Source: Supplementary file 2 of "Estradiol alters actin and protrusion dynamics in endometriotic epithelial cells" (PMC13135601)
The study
The authors film live 12Z cells, a human endometriotic epithelial cell line, by lattice lightsheet microscopy, and test whether the oestrogen 17β-estradiol affects cell shape, protrusions and actin movement. Cells are seeded on collagen I-coated coverslips and kept at 37 °C.

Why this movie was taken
It is an example of the 3D imaging. One cell carries LifeAct-GFP, a probe for actin (mainly F-actin, with some binding to G-actin). The movie is a 3D rendering of that signal, shown as a grey surface with a dark outline on a plain grey background, seen obliquely; grey shading is surface relief, not brightness of the probe. A companion movie shows the same cell as a 2D maximum intensity projection. The caption does not say whether this cell received estradiol or vehicle. Volumes in the study were taken about every 10 s with 0.2 µm slices; the movie covers 1 hour in total. No clock or scale bar is visible in the frames supplied.

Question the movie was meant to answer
How do the outline and surface of a single cell, as marked by its actin, behave in 3D over an hour?

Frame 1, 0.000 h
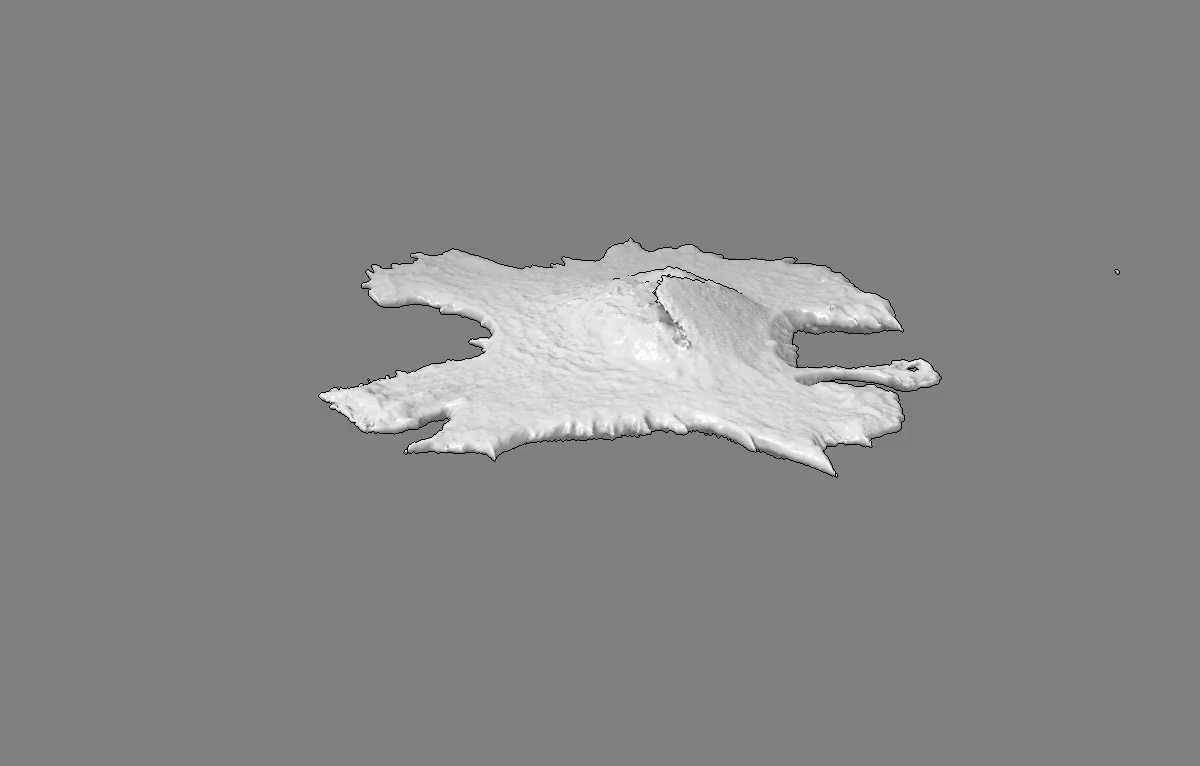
This 12Z cell is an endometriotic epithelial cell, alone in this field on collagen I, held in shape by its actin cortex and by adhesions to the matrix beneath. In crawling cells generally, Arp2/3-branched actin pushes out thin lamellipodia, bundled filaments form filopodia, integrin adhesions anchor them, and myosin II pulls the edge back; the balance sets the outline. The study asks whether estradiol shifts that balance, but this cell's treatment is unknown, so here we can only follow one actin-defined surface. The companion projection of the same cell carries a clock and a scale: its matching frames are 10 s apart, so real durations are a quarter longer than the time labels imply.

At the start the cell is well spread, over about 2,700 µm², and multipolar, with no single obvious front. Several broad arms reach out on opposite sides, and the margins between them curve inward, as expected where contractile tension is borne between adhesion sites. Small spikes and ribs along the margin are probably filopodia, microspikes or retraction fibres, which one frame cannot separate. One slender process ends in a paddle with a small hole, either a probing tip or a tail left by retraction. The cell body rises over what is almost certainly the nucleus, an oval of weak LifeAct signal in the projection. Its steep crest and cleft cross that oval, and the projection shows no bright ruffle there, so a gap in the rendered surface where LifeAct is weak is more likely than a dorsal ruffle.

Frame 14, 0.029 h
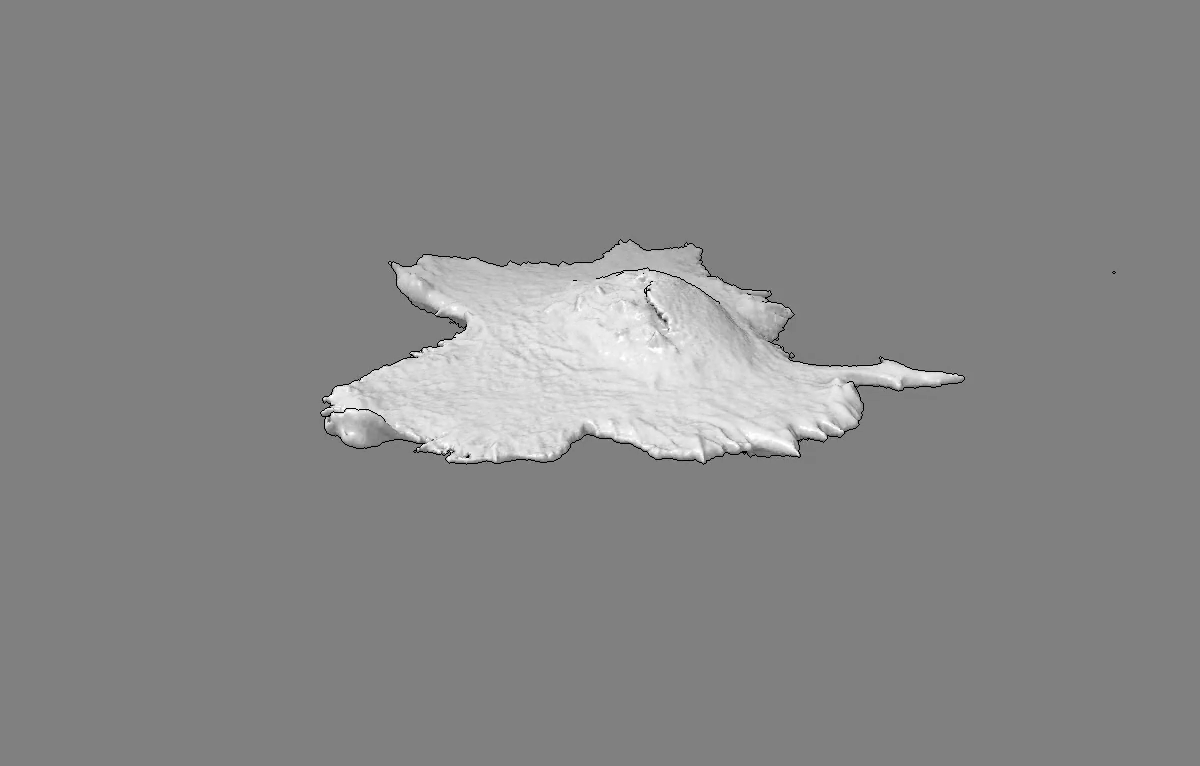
The cell is redistributing its edge: one arm is lost while the near margin spreads. The far arm beside the slender process shortens, its tip turning blunt before it draws in against the body. Adhesions at its tip have probably let go, leaving myosin II contraction to reel it in; the withdrawal is steady across frames, not a single snap, and in the companion projection the arm's actin condenses into a bright band as it goes.

Meanwhile the near margin, first a taut inward curve, advances as ribbed lobes on either side of a remaining notch, and the cleft between the two near arms opposite fills in. This fits Arp2/3-driven lamellipodia spreading between adhesion sites. At that corner a rounded fold appears late, probably a ruffle lifting off the collagen.

The slender process loses its paddle and hole and its tip reaches slightly farther, which favours a probing protrusion over a retracting tail. The central cleft persists but narrows, and small ridges roughen the summit; since this is the actin-poor region over the nucleus, patchy LifeAct signal is the likelier cause than ruffling.

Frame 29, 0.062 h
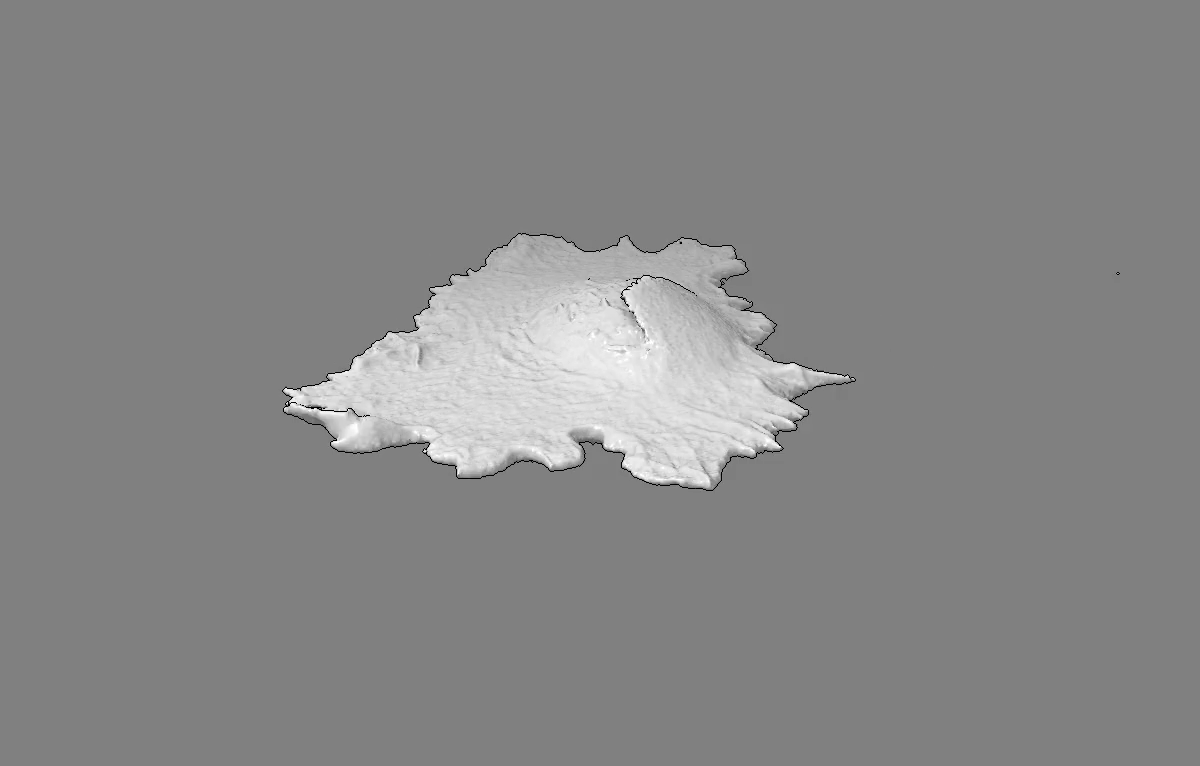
The cell is becoming lopsided, pulling in the side that bears the slender process while pushing out the opposite side. After holding its length briefly, the process shortens steadily over about the last 100 seconds and shrinks to a small spike on a broad base; the margin beside it retreats too, leaving teeth that are probably retraction fibres or resisting adhesion sites. Loss of tip adhesion followed by actomyosin contraction would explain this, so the earlier extension was brief and the probing interpretation is weakened. In the companion projection a fine thread stays stretched out where the process had been, as a retraction fibre would, too faint for this surface to show.

Opposite, the tapered arm lengthens while the arm behind it draws back. A steep, probably raised sheet appears in the cleft between them and then flattens as the cleft fills, consistent with a ruffle or lamellipodium settling onto collagen. The near margin also advances in lobes, but its notch stays, suggesting local restraint.

The body's mound stays put, so this is edge remodelling, not yet migration. Its cleft nearly closes, then reopens as a sharp-lipped step across the nuclear region, where a gap in LifeAct signal remains more likely than a ruffle.

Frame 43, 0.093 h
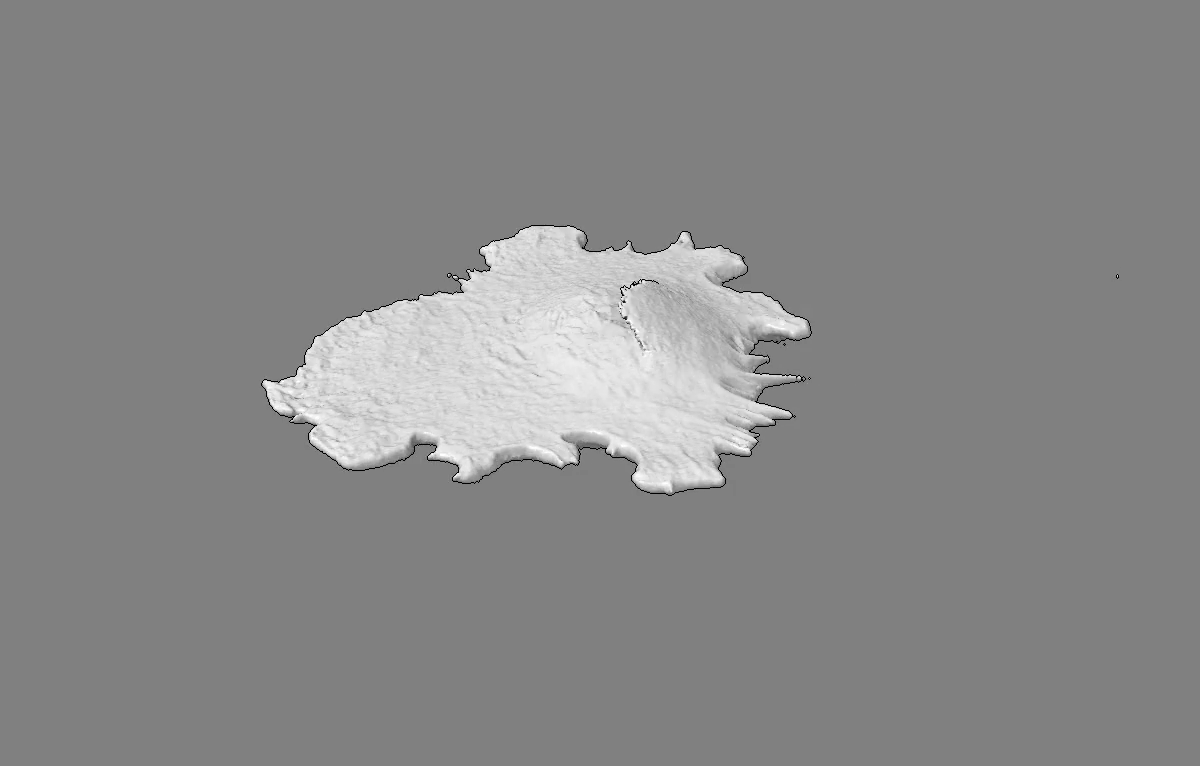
The cell is becoming more clearly polarised, building a broad lamella on the side opposite the former slender process. The raised fold beside the tapered arm merges into the sheet within about 40 seconds, supporting a ruffle or lamellipodium settling onto collagen. The arm's far-side margin then bows outward, most clearly in the last 40 seconds, turning a pointed tip into a wide fan. Such spreading along a margin suggests Arp2/3-branched actin growth more than a single filopodial bundle.

The opposite side draws in, leaving thin spikes with deepening bays between them. The slender process is now a beaded thread, probably a retraction fibre whose LifeAct signal is near the rendering threshold. Retreat is not uniform: a blunt lobe beside it extends.

Advance along the near margin has partly reversed, with scalloped bays opening between persistent points, probably adhesions resisting contraction. The body's mound stays near its place. The step's lip becomes ragged and pitted, which slightly favours a gap in LifeAct signal over a dorsal ruffle.

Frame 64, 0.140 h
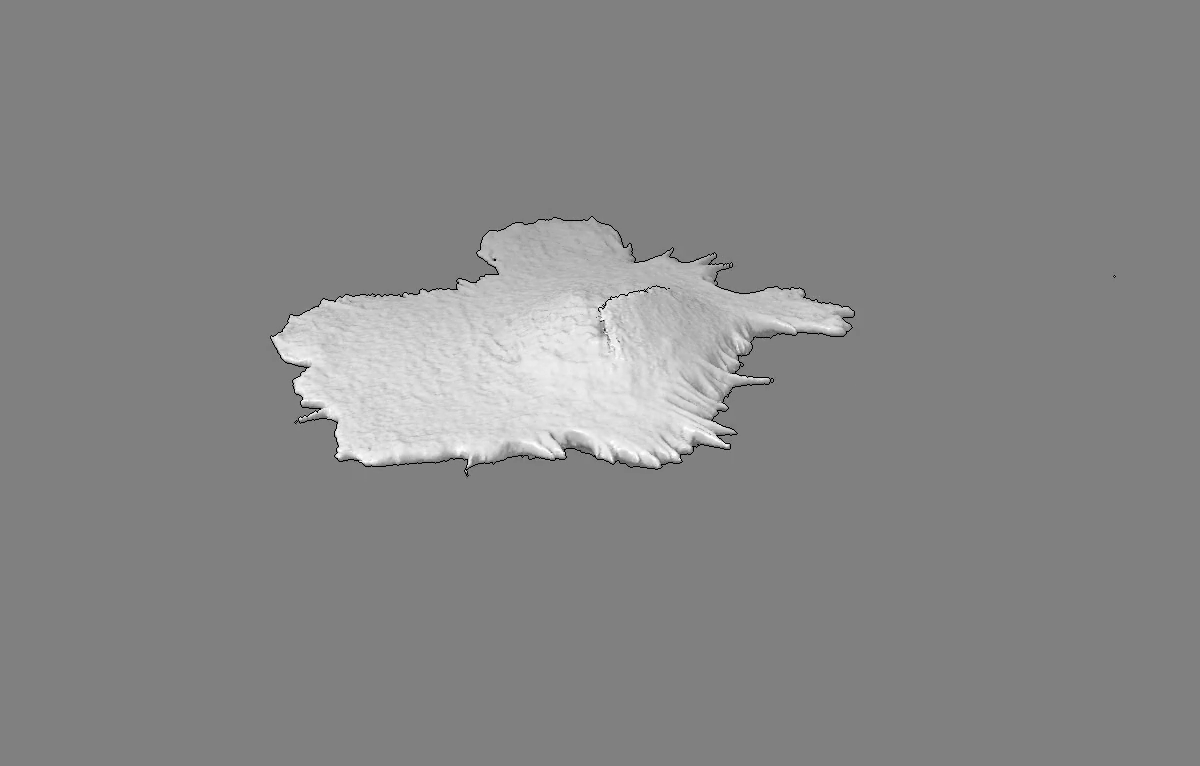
The cell now sorts its edge into a spreading sheet and a retracting flank, while also sending a narrow arm out beyond that flank. The lamella's pointed tip breaks into small teeth and its outermost edge does not advance; instead its far margin spreads outward and nearby bays in the near margin fill, squaring it off. Branched actin growth between adhesion sites probably drives this. The far lobe likewise widens into a rounded fan.

On the opposite flank, the near lobe splits into teeth and withdraws, and the margin pulls in with ribs running up toward the body, probably folds or actin bundles under myosin II tension. The blunt lobe lengthens steadily, then slows as its tip frays. Because its tip gains ground, it is a real protrusion, not just a tail left behind, although retreat beside it exaggerates its length.

The step's lip shifts slightly toward the lamella, perhaps the start of body movement. Its shape persists, so its origin remains unresolved.

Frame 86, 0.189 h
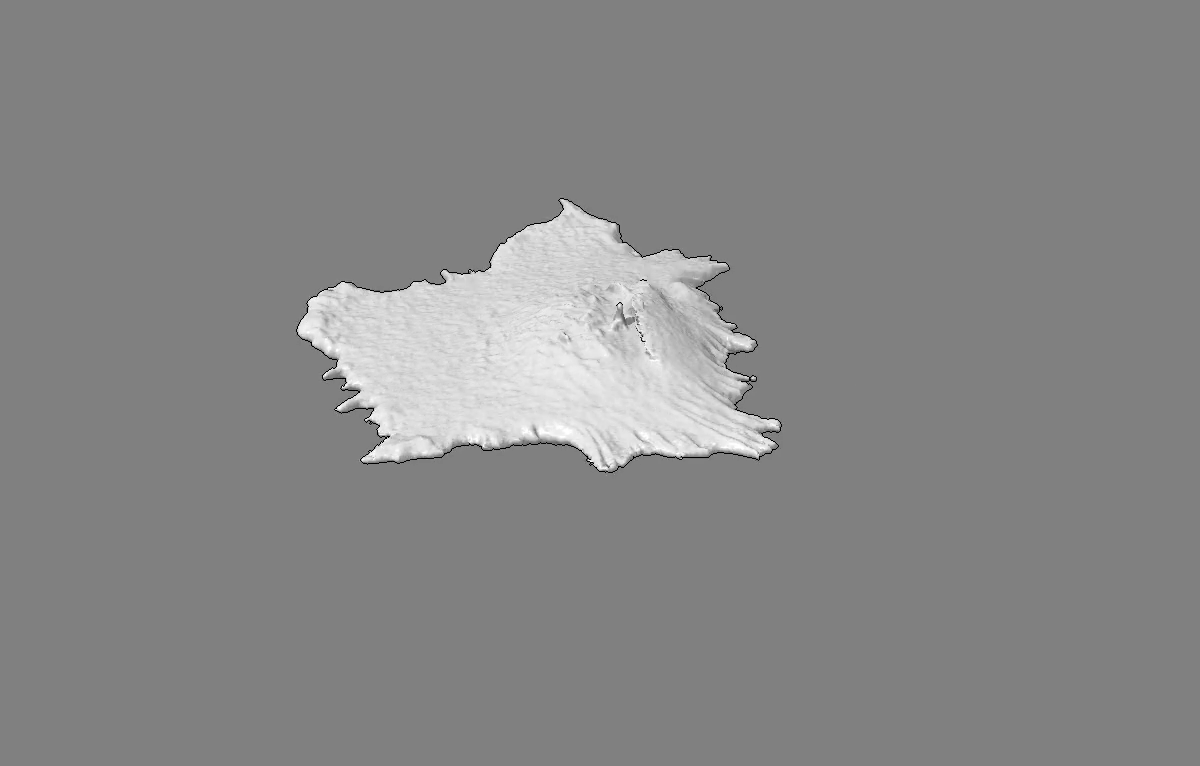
The cell is losing its short-lived polarity: the broad lamella pulls in, and most of the opposite flank draws in with it, so the footprint shrinks by about a tenth, while only the near corner of that flank pushes out. The lamella's outer margin retreats steadily, leaving teeth that are probably retraction fibres or adhesion sites resisting myosin II pull, so calling the cell polarised toward this side was premature.

On the opposite flank, the narrow arm holds for about a minute, then collapses to the ragged margin over the next minute and a half, fastest at the end, probably after its tip adhesions let go. As it goes, the near corner lengthens, and long ribs run from it toward the summit, probably actin bundles or folds under tension between a new anchorage and the body. Actin may be redeployed from one protrusion to the other, but this is a guess.

The far lobe narrows to a point. The step's lip shifts toward the advancing corner, undoing the earlier hint of movement toward the lamella, and breaks into pits, which favours patchy apical LifeAct signal over one coherent ruffle.

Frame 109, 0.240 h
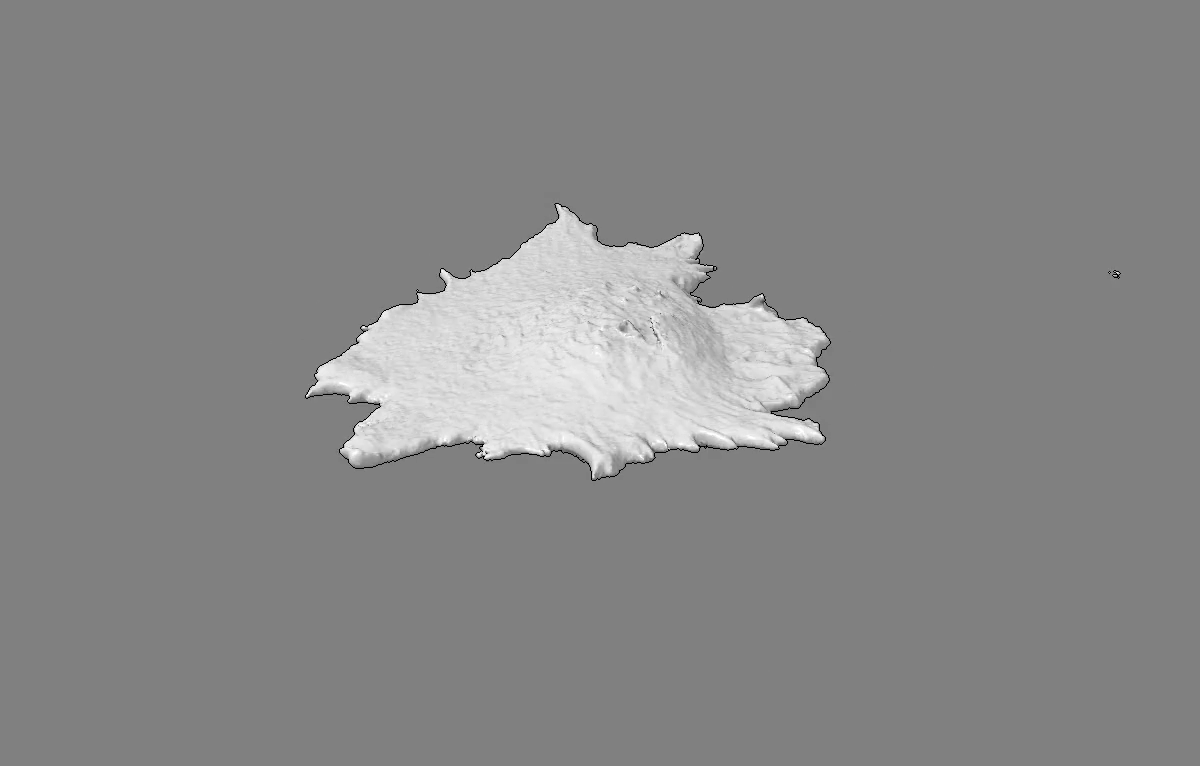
The cell now reverses its bias by building a new lamella on the flank that had been retracting. A smooth, thick lobe pushes out within about 40 seconds between the far lobe and the near corner, joined by a second beside it. The two then broaden and merge into a thin, ribbed fan over rather more than another minute. A bleb could also emerge this fast, but flattening and sideways fusion fit Arp2/3-driven sheets spreading onto collagen better, and the companion projection shows bright, ruffling actin ridges in this sheet. The near corner lengthens too, persisting as a spike beside the fan.

On the old lamella, the far corner withdraws steadily, yet the teeth beside it consolidate into an advancing point, leaving a notch next to the near corner. This side is therefore reshaping, not simply becoming a tail. On the near margin, a rounded lobe swells for well over a minute, then shrinks to a small spike, probably a protrusion that failed to anchor.

The summit's cleft shrinks to a short pitted line while the mound stays, further favouring patchy LifeAct signal over a ruffle.

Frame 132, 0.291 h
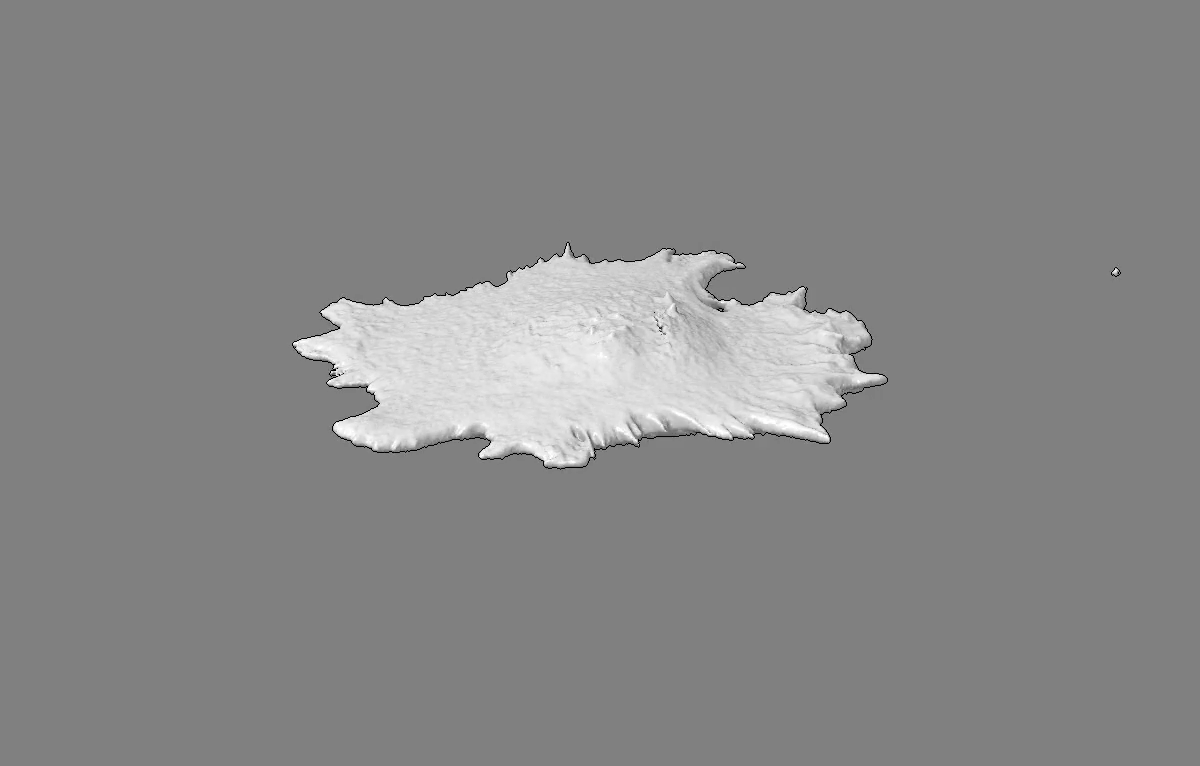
The cell is stretching between two opposed protrusive ends, so "reverses its bias" was too simple: it is now closer to bipolar. The new fan advances steadily throughout these nearly four minutes, by about 5 µm, its smooth rim breaking into points, the longest near its middle. This suggests branched-actin growth continuing while parts of the edge stall or pull back between anchored or bundled tips. The old lamella first draws in slightly and frays into fine teeth; then, in about the last minute and a half, these lengthen into several broader points.

Meanwhile the far margin withdraws steadily, leaving its former apex as a thin spike, probably a retraction fibre. The far lobe extends into a hooked arm, and the bay beside the fan deepens into a smooth arc, the shape expected of a contractile edge held between two adhesions.

On the near margin the old spike shrinks before a new ruffled lobe pushes out beside it, again a local turnover of protrusions. The mound barely moves, so opposing ends may be balancing each other's pull. Part of the summit pitting closes, while a small pitted peak persists.

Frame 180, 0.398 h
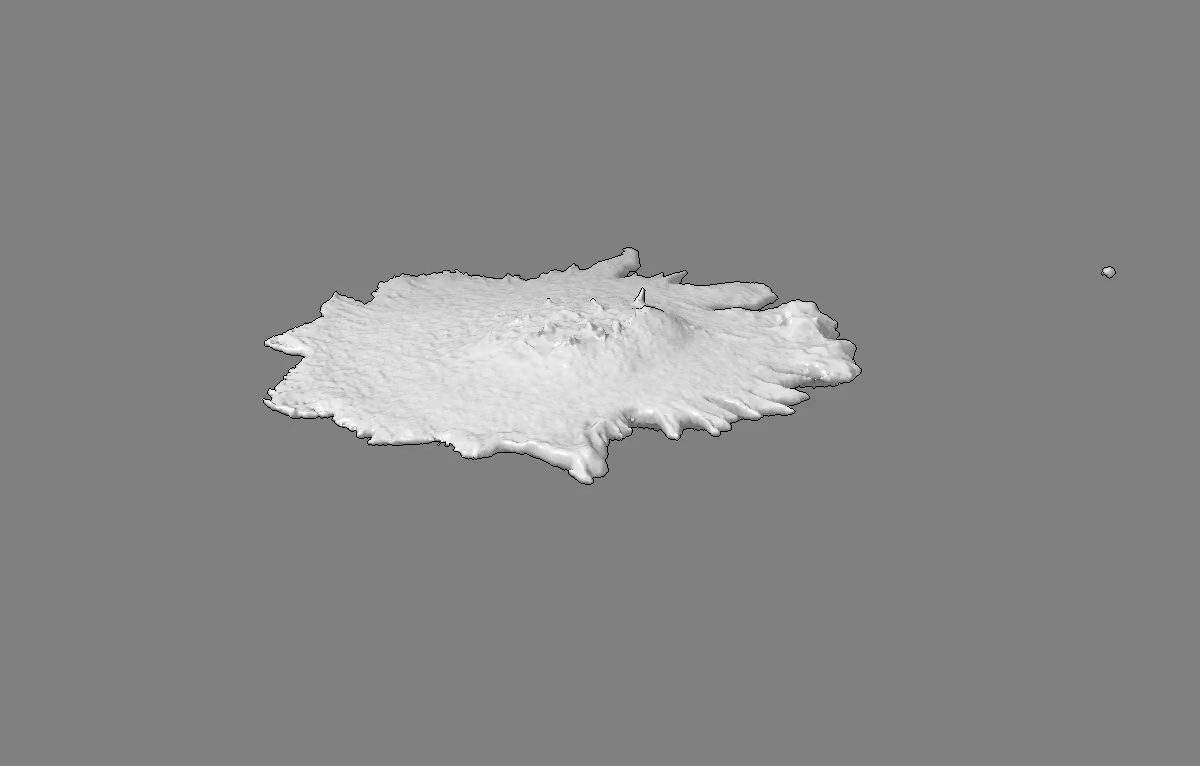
The bipolar balance is tipping back toward the old lamella. The opposite fan first narrows and reaches farther, then in about the last two and a half of these eight minutes loses all that gain and more. Its tip thickens into raised folds before drawing in, a sequence typical of a lamellipodium that fails to adhere and ruffles backward while myosin II pulls. Its near flank, including the long corner spike, withdraws to a row of parallel teeth, probably retraction fibres or bundles ending at adhesions. Meanwhile the old lamella fills its notches and spreads by about 5 µm, mostly late, perhaps as tension from the failing fan eases.

On the far side, the hooked arm frays while a lobe from its base grows across the contractile bay into a long finger; a second finger appears nearby. So that arc was not a lasting restraint. The near lobe lengthens into a foot, folds up briefly, then stays as a point on a broader base.

Summit pits spread and shift while an upright spike grows beside them: perhaps a dorsal protrusion, perhaps an isolated actin-rich patch. The mound barely moves.

